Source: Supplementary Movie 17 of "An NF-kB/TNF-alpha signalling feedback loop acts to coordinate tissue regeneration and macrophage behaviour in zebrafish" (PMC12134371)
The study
The authors cut the tail fin of living zebrafish larvae behind the notochord, film macrophages for about 4 h, and test what NF-kB and TNF-alpha signalling, including TNF receptors 1a and 1b, do in their behaviour and in fin regrowth.

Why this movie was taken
By its legend, it is the uninjected control (no Cas9 or gRNA) for the tnfrsf1b CRISPR experiment. Red is most likely mCherry in macrophages (fms:gal4; UAS:NfsB-mCherry). The paper does not identify the elongated red fibres. Single panel; clock in hours:minutes, 00:00 to 03:30, 22 frames (about 10 min apart if evenly spaced). Scale bar 50 µm. Unsure: the text also cites Movie 17 for a tnfa CRISPR comparison in larvae whose macrophages express an NF-kB inhibitor (IkBA-SR). The legend puts the injury at the bottom, but the tail seems to point right here, so the position of the wound is not certain.

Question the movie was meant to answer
How do macrophages in the tail move after amputation, in what direction, how fast and how straight?

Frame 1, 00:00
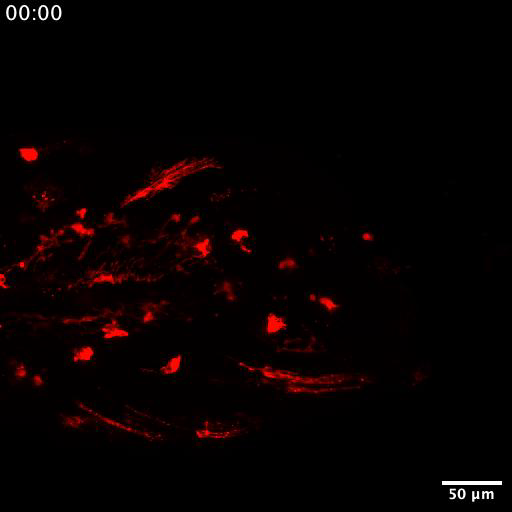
In the larval tail, macrophages act as mobile sentinels that crawl through the thin fin fold between its epithelial sheets. After amputation, damage cues such as hydrogen peroxide, ATP and chemokines are known to draw them toward the cut. There they clear debris and release cytokines, including TNF-alpha, which acts through receptors 1a and 1b and can activate NF-kB; in other zebrafish work, early TNF-alpha from macrophages supports fin regrowth through receptor 1a (PMC5596562). This larva is listed as an uninjected control, so its macrophages should show the baseline migration against which loss of receptor 1b is judged.

At the start, macrophages, most likely marked by mCherry, are dispersed through the tail, denser toward the trunk and sparse toward the apparent tip. That blunt margin is probably the cut, because sister movies with the tail laid out this way have the injury there, but no cluster marks it yet. Macrophage bodies, roughly 10 to 20 µm across, vary: several are compact or wedge-shaped, while one is crescent-shaped with a thin extension, suggesting active protrusion. Small bright specks may be cell fragments or engulfed material. The brush-like fibres, some about 100 µm long, and the branched network along the trunk look unlike typical macrophages; they could be xanthophores, which the fms promoter also labels (PMC4596833), or fin-fold mesenchymal cells spread along actinotrichia. A single time point cannot reveal direction, speed or straightness.

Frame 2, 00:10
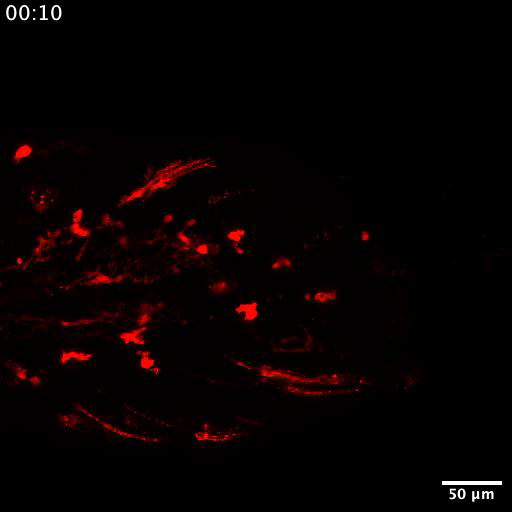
Individual macrophages are already crawling, but they do not yet share a direction. The large wedge-shaped macrophage in the distal tail travels about 25 µm trunkward, roughly 2.5 µm/min. A ventral neighbour moves about 17–20 µm the same way, while a branched cell nearer the trunk shifts almost as far toward the tip, so these two end up close together. These matches assume that the nearest similar cell is the same cell.

Shape changes accompany the movement: one compact macrophage stretches to about 25 µm with little net travel, and the wedge becomes lobed. This is probably actin-driven protrusion and rear retraction as the cells probe the matrix. The crescent-shaped cell largely keeps its place, so activity differs from cell to cell.

The brush-like fibres keep their form and shift only about 3 µm with the whole tail, which supports a stationary cell type. One interval cannot separate patrolling from recruitment to a wound, and gives only net displacement, not straightness.

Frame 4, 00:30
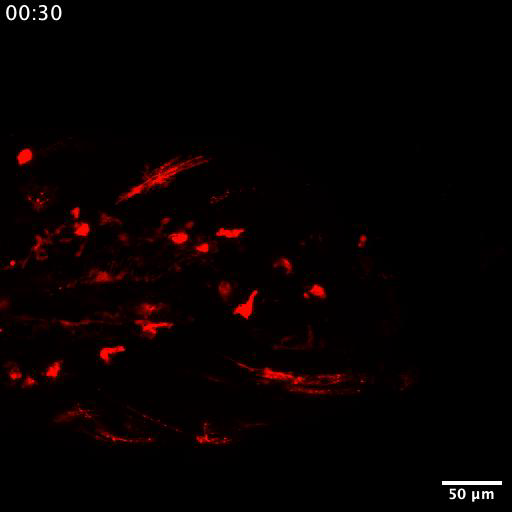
Macrophages in the ventral tail now move with some persistence, but still in opposing directions, which fits local patrolling better than collective recruitment toward one source. The two ventral cells that had converged separate again: the branched one continues about 18 µm toward the tip, while its neighbour travels about 30 µm trunkward. Another ventral macrophage shifts about 20 µm trunkward. Both trunkward movers cover most of that distance in the first ten minutes, at roughly 1.5–2.4 µm/min, then slow.

The large wedge-shaped macrophage has stopped advancing after its earlier run. It instead extends an arm toward the tip, probably actin-driven probing that has not yet committed it to a new direction. Dorsally, a stretched macrophage becomes bright, then rounds up about 17 µm away; it may have entered the imaged depth rather than increased its reporter.

The few distal macrophages remain near their positions, so no gathering at the apparent tip is visible. This pattern does not establish where the wound lies.

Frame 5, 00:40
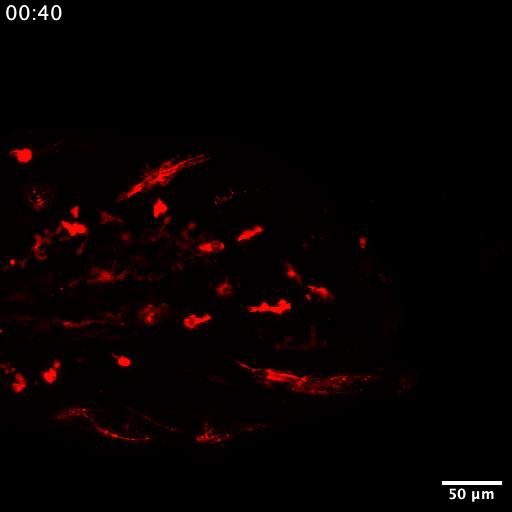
Macrophages in the middle of the tail now mostly move toward the apparent tip, the first sign of a shared direction, which weakens the local-patrolling reading. The branched ventral macrophage, if matched correctly, covers about 37 µm (3.7 µm/min), its fastest step so far. The former wedge follows the arm it was extending, stretching to about 35 µm as its centre shifts about 20 µm tipward. A dorsal elongated macrophage moves about 17 µm the same way. The ventral macrophage that had gone trunkward reverses by about 12 µm and rounds up, trailing a thin process that is probably a retracting rear.

The alignment is incomplete: a compact dorsal macrophage appears about 30 µm from its likely earlier position, toward the dorsal fibres, though its identity is uncertain, and trunk-side cells barely travel. Two macrophages show round dark centres about 5–8 µm wide, possibly phagosomes or vacuoles, or nuclei with less reporter. A tipward cue is plausible, but one interval cannot establish recruitment.

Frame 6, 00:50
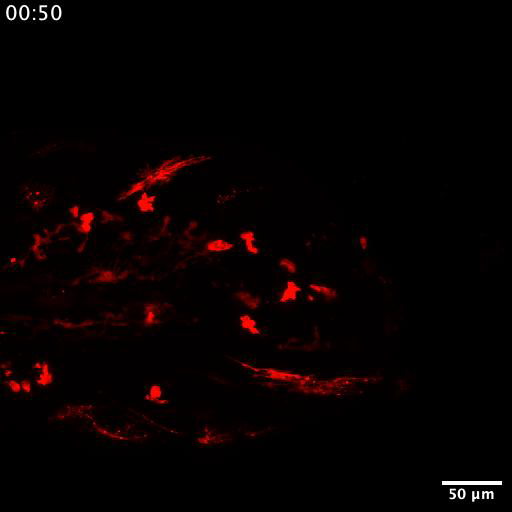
The tipward bias persists for a second interval, making directed migration more plausible. The branched ventral macrophage again advances fastest, about 43 µm (4.3 µm/min) if matched correctly, and a dimmer neighbour shifts about 20 µm tipward. The rounded ventral macrophage moves about 37 µm tipward and toward the ventral edge, directly away from its thin process, which supports reading that process as its rear. It now has a thin, flat extension on its ventral side, probably a new protrusion.

The former wedge shortens from about 35 µm to a compact, angular body as its centre moves about 21 µm tipward and dorsally, consistent with rear contraction following extension. Its more dorsal neighbour reorients with little travel, while the compact macrophage near the dorsal fibres goes about 12 µm trunkward and extends several short arms. A bright trunk-side dorsal macrophage disappears, probably by leaving the imaged depth or field.

The most distal macrophages barely move, so recruitment to the tip itself remains unproven.

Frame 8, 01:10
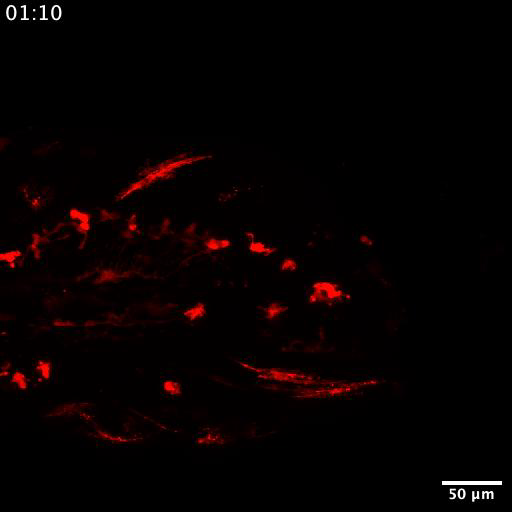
Directed migration now ends, for several macrophages, in contact with one another. During the first ten minutes the fast branched ventral macrophage advances about 42 µm (4.2 µm/min), its third such step in a row, while the former wedge shifts about 13 µm and touches the dim elongated cell ahead of it. By 01:10 these neighbours form an arched mass about 30 µm wide, probably two or three overlapping or adhering cells; fusion cannot be judged. The mass forms over a bright bead about 4 µm wide that has lain beside the dim cell since the start. The bead may be debris or a fragment of a dying cell, and so a possible target, though chance could also explain the meeting. The star-shaped macrophage behind could be the dim neighbour moving about 21 µm tipward or the fast cell turning back, so the fast track becomes uncertain here.

Trunkward of these, another macrophage advances about 38 µm tipward at a steady 1.9 µm/min. The rounded ventral cell goes 21 µm tipward, then backs up about 9 µm. The macrophage beneath the dorsal fibres withdraws about 21 µm, then dims.

Gathering still stops short of the tip. The most distal body, only about 8 µm across at the start, has become two joined beads and dimmed by about half, so it may be a rounded or dying cell and is a poor gauge of recruitment.

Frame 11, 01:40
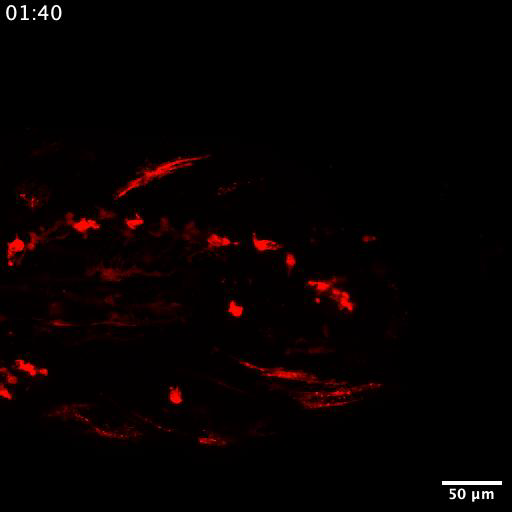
The tipward bias now gives way to pausing and reshaping near contacts, with little net travel for most macrophages. The macrophage that was advancing steadily goes about 34 µm farther tipward in twenty minutes (roughly 1.7 µm/min, nearly straight), then stops and becomes compact by 01:40. It has not touched the group ahead, so contact cannot explain its halt; fading or saturation of a cue is possible.

The grouped macrophages briefly outline a dark-centred loop, then spread into a lobed chain about 45 µm long, favouring several loosely adhering cells over one fused cell. The bead beside them stays put as they reshape, so it is a separate object. The star-shaped macrophage behind them leaves its place within ten minutes. A dim elongated body then lies about 20 µm dorsally, against another macrophage, and fades by 01:30; this is probably the same cell leaving the imaged depth.

The rounded ventral macrophage stretches and runs about 16 µm trunkward, then returns about 24 µm, ending under 10 µm from its start: motile, but hardly directed. Dorsal macrophages mostly protrude and retract in place, perhaps scanning tissue. The group's leading edge remains about 50 µm short of the probable cut margin, so macrophages gather near it without reaching it.

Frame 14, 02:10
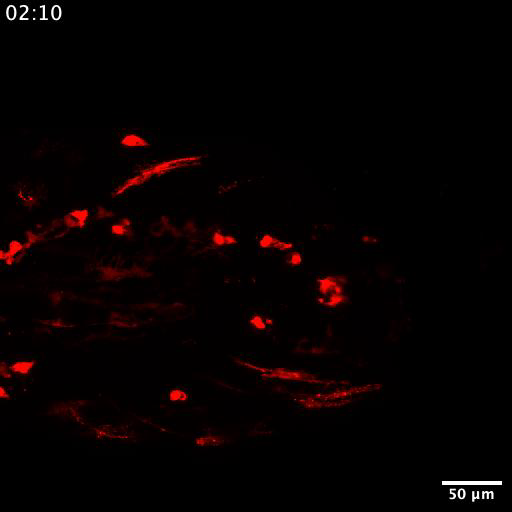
A persistent migrant now enters a tail where most resident macrophages reshape in place. A newly visible macrophage along the dorsal margin goes about 42 µm, then 32 µm tipward in successive ten-minute steps (roughly 3.7 µm/min, nearly straight), passing the dorsal fibres with a smooth, tapered body. Its directness fits guidance by a cue or by tissue structure.

The macrophage that had paused short of the group shifts about 23 µm tipward and ventrally, mostly in one ten-minute step, so its earlier halt was temporary. The ventral macrophage again runs out about 13 µm and returns close to its start, now with a round dark centre.

The grouped macrophages briefly separate into two bodies, rejoin as a chain, then draw into a dark-centred cluster about 25 µm wide. The gap further argues against one fused cell; they may surround debris. A dorsal macrophage passes through a C shape, possibly engulfing something. The distal cell still stays put.

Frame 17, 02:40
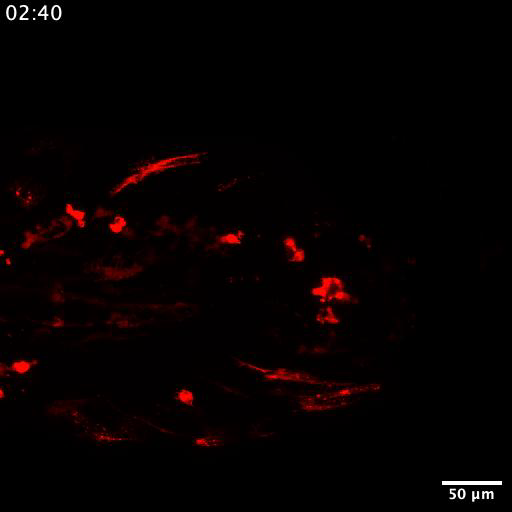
Macrophages in the distal half keep joining neighbours, while the trunkward half loses cells, so local gathering continues without a tail-wide stream. The macrophage that had paused short of the group moves about 30 µm tipward and dorsally by 02:20. By 02:30 it is no longer separate and the group has gained a bright lobe on the trunkward side, where it was approaching, so it probably joined. A dimmer lobe emerges from the group's tipward side at the same time and lies ventral to it by 02:40; this is more likely an earlier member working loose than the recruit. More dorsally, an elongated macrophage shifts about 12 µm tipward and joins a rounded one in a dumbbell. Signals from early arrivals or shared debris could promote both contacts.

The dorsal-margin migrant reverses, running about 42 then 54 µm trunkward (up to 5.4 µm/min), and leaves the field. Its straight path out and back along the fin margin fits guidance by tissue structure better than a lasting pull toward the cut.

The ventral macrophage stretches and rounds up near its start. A dorsal one briefly forms a ring, perhaps around a vacuole. The small distal body stays put.

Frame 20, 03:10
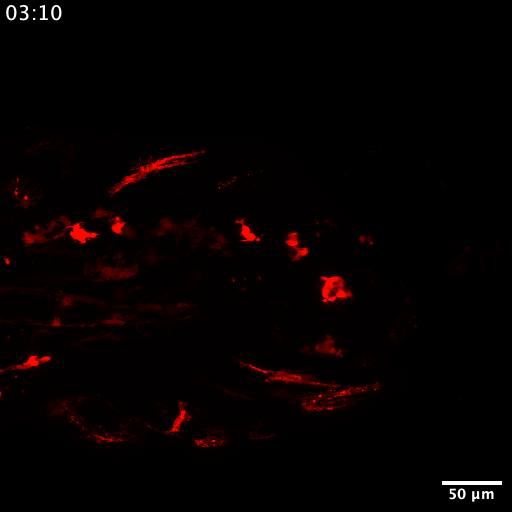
Macrophage contacts now prove reversible: one cell leaves the distal group while the rest stay together. The ventral lobe pulls away as a separate body within ten minutes and lies about 25 µm ventral of its start by 03:10, dimmer, probably sinking out of the imaged depth. The remaining mass stays larger than before the recent arrival, so the recruit has probably remained and an earlier member has left. The remaining cells tighten into a ring about 25 µm wide around dark gaps, with the bead now at its edge; the gaps may be debris, vacuoles or spaces between cells. The dorsal dumbbell pair persists in place.

The ventral macrophage gives up its out-and-back shuttling, drifts about 19 µm toward the ventral edge (roughly 0.6 µm/min), then stretches across the tail axis. A dorsal macrophage advances about 17 µm tipward in one ten-minute step, then reorients. Beneath the dorsal fibres, another extends an arm dorsally and retracts it with little travel, consistent with actin-driven probing. Single cells thus mostly survey locally, while the group holds its place about 60 µm from the probable cut margin.

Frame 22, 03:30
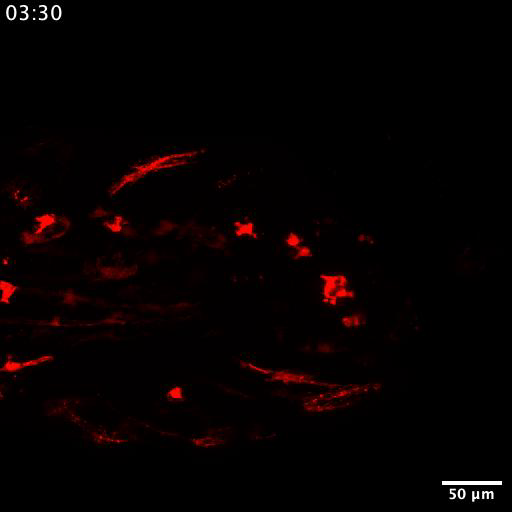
Macrophages end the movie as mixed local movers, with two trunk-side cells pulling trunkward and none reaching the apparent tip. A dorsal trunk-side macrophage moves about 30 µm trunkward by 03:20 (3 µm/min), then stops over a dim oval. The oval belongs to the stationary branched network this macrophage has been crawling on, possibly xanthophores, so the halt may be a pause on a familiar path. More ventrally, another macrophage shifts its body about 19 µm trunkward while the tip of its process stays put, leaving an arm roughly 35 µm long; its rear is probably still adhering. A further macrophage enters the field at the trunk by 03:30.

The ventral macrophage rounds up as it travels about 19 µm dorsally in ten minutes, so its shuttling had not ended, as I suggested at 03:10. The cell that left the group may be returning, as a body reappears about 28 µm away beside the group; the faint signal left at the old site is a fixed structure already there.

The ring-shaped group, dumbbell pair and small distal body hold position. Bursts and reversals dominate each step, but over the whole movie macrophages have gathered in the distal tail. That fits partial recruitment toward a cut at the tip, mixed with local surveillance.

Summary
Macrophages crawl through the larval tail by protruding, contracting and pulling in the rear. Damage cues can direct that crawling, and TNF-alpha from macrophages is known to influence fin regrowth (PMC5596562). In this listed control, macrophages began dispersed and moved in opposing directions (00:00–00:30). From 00:30 to 01:00 several mid-tail cells shared a heading toward the apparent tip, probably the cut margin; if matched correctly, one branched cell kept up about 4 µm/min. By 01:10 neighbours had met in an arched mass beside a small fixed bead. This group persisted about 60 µm short of the margin, took in another cell by 02:30 and lost one by 02:50. A dorsal pair also formed by 02:40 and stayed together. Elsewhere cells paused, reshaped and reversed: a ventral cell shuttled near one place, and a dorsal-margin migrant ran tipward, then back trunkward at up to 5.4 µm/min. The area occupied by macrophages in the distal tail roughly doubled between 00:00 and 03:30. An early directed phase thus built a distal group, then gave way to local contacts and surveillance, without arrival at the margin.

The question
The movie answers partly. Step by step, direction is mixed, with a tipward bias mainly at 00:40–01:00. Net travel is clearer: two dorsal macrophages in the distal half crept roughly 25–35 µm tipward relative to the tissue over the movie, while two trunk-side ones drifted a similar distance trunkward. Net step speeds run from near zero to about 5 µm/min, with active cells often at 2–4. Straightness (net over path) varies widely: about 0.9 for one macrophage that advanced 120 µm tipward from 00:50 to 02:20, but under 0.1 for the ventral cell, which travelled roughly 150 µm between 01:10 and 03:30 and ended about 7 µm from its start. In another tail-wound study, macrophages within 200 µm of the edge counted as recruited, and those starting there moved more slowly and less straight than distant ones (PMC7917198); the wandering distal cells here fit that pattern. Ten-minute intervals make some identities uncertain and underestimate path length. The wound's position is inferred from sister movies, and one control cannot reveal the role of receptor 1b.

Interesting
1. The distal macrophages gather beside a bead about 4 µm wide that was there from 00:00 and stayed fixed in the tissue. Dark centres appear within the group at 01:10 and 01:30, vanish as it spreads, and return from 02:10. The cells may be attracted to debris or a dying-cell fragment; the dark centres could be vacuoles or gaps. The gathering is fairly certain, its cause is not. Membrane and nuclear labels with a cell-death dye would separate these options.

2. The most distal body, about 8 µm across, stays in place, becomes two joined beads and dims by about half by 01:10, faster than the dorsal fibres fade. It could be a dying cell, or one leaving the imaged depth; I have low confidence in either. Deeper z-stacks with annexin V or a caspase reporter would distinguish them.

3. A trunk-side macrophage crawls back and forth along a dim, stationary branched network and at 03:30 lies over an oval part of it, about 40 µm long. The network could be xanthophores, which the fms promoter also labels (PMC4596833), or another reporter-positive tissue, and the contact could be only projection. Z-stacks with a pigment-cell or vascular reporter would test this.

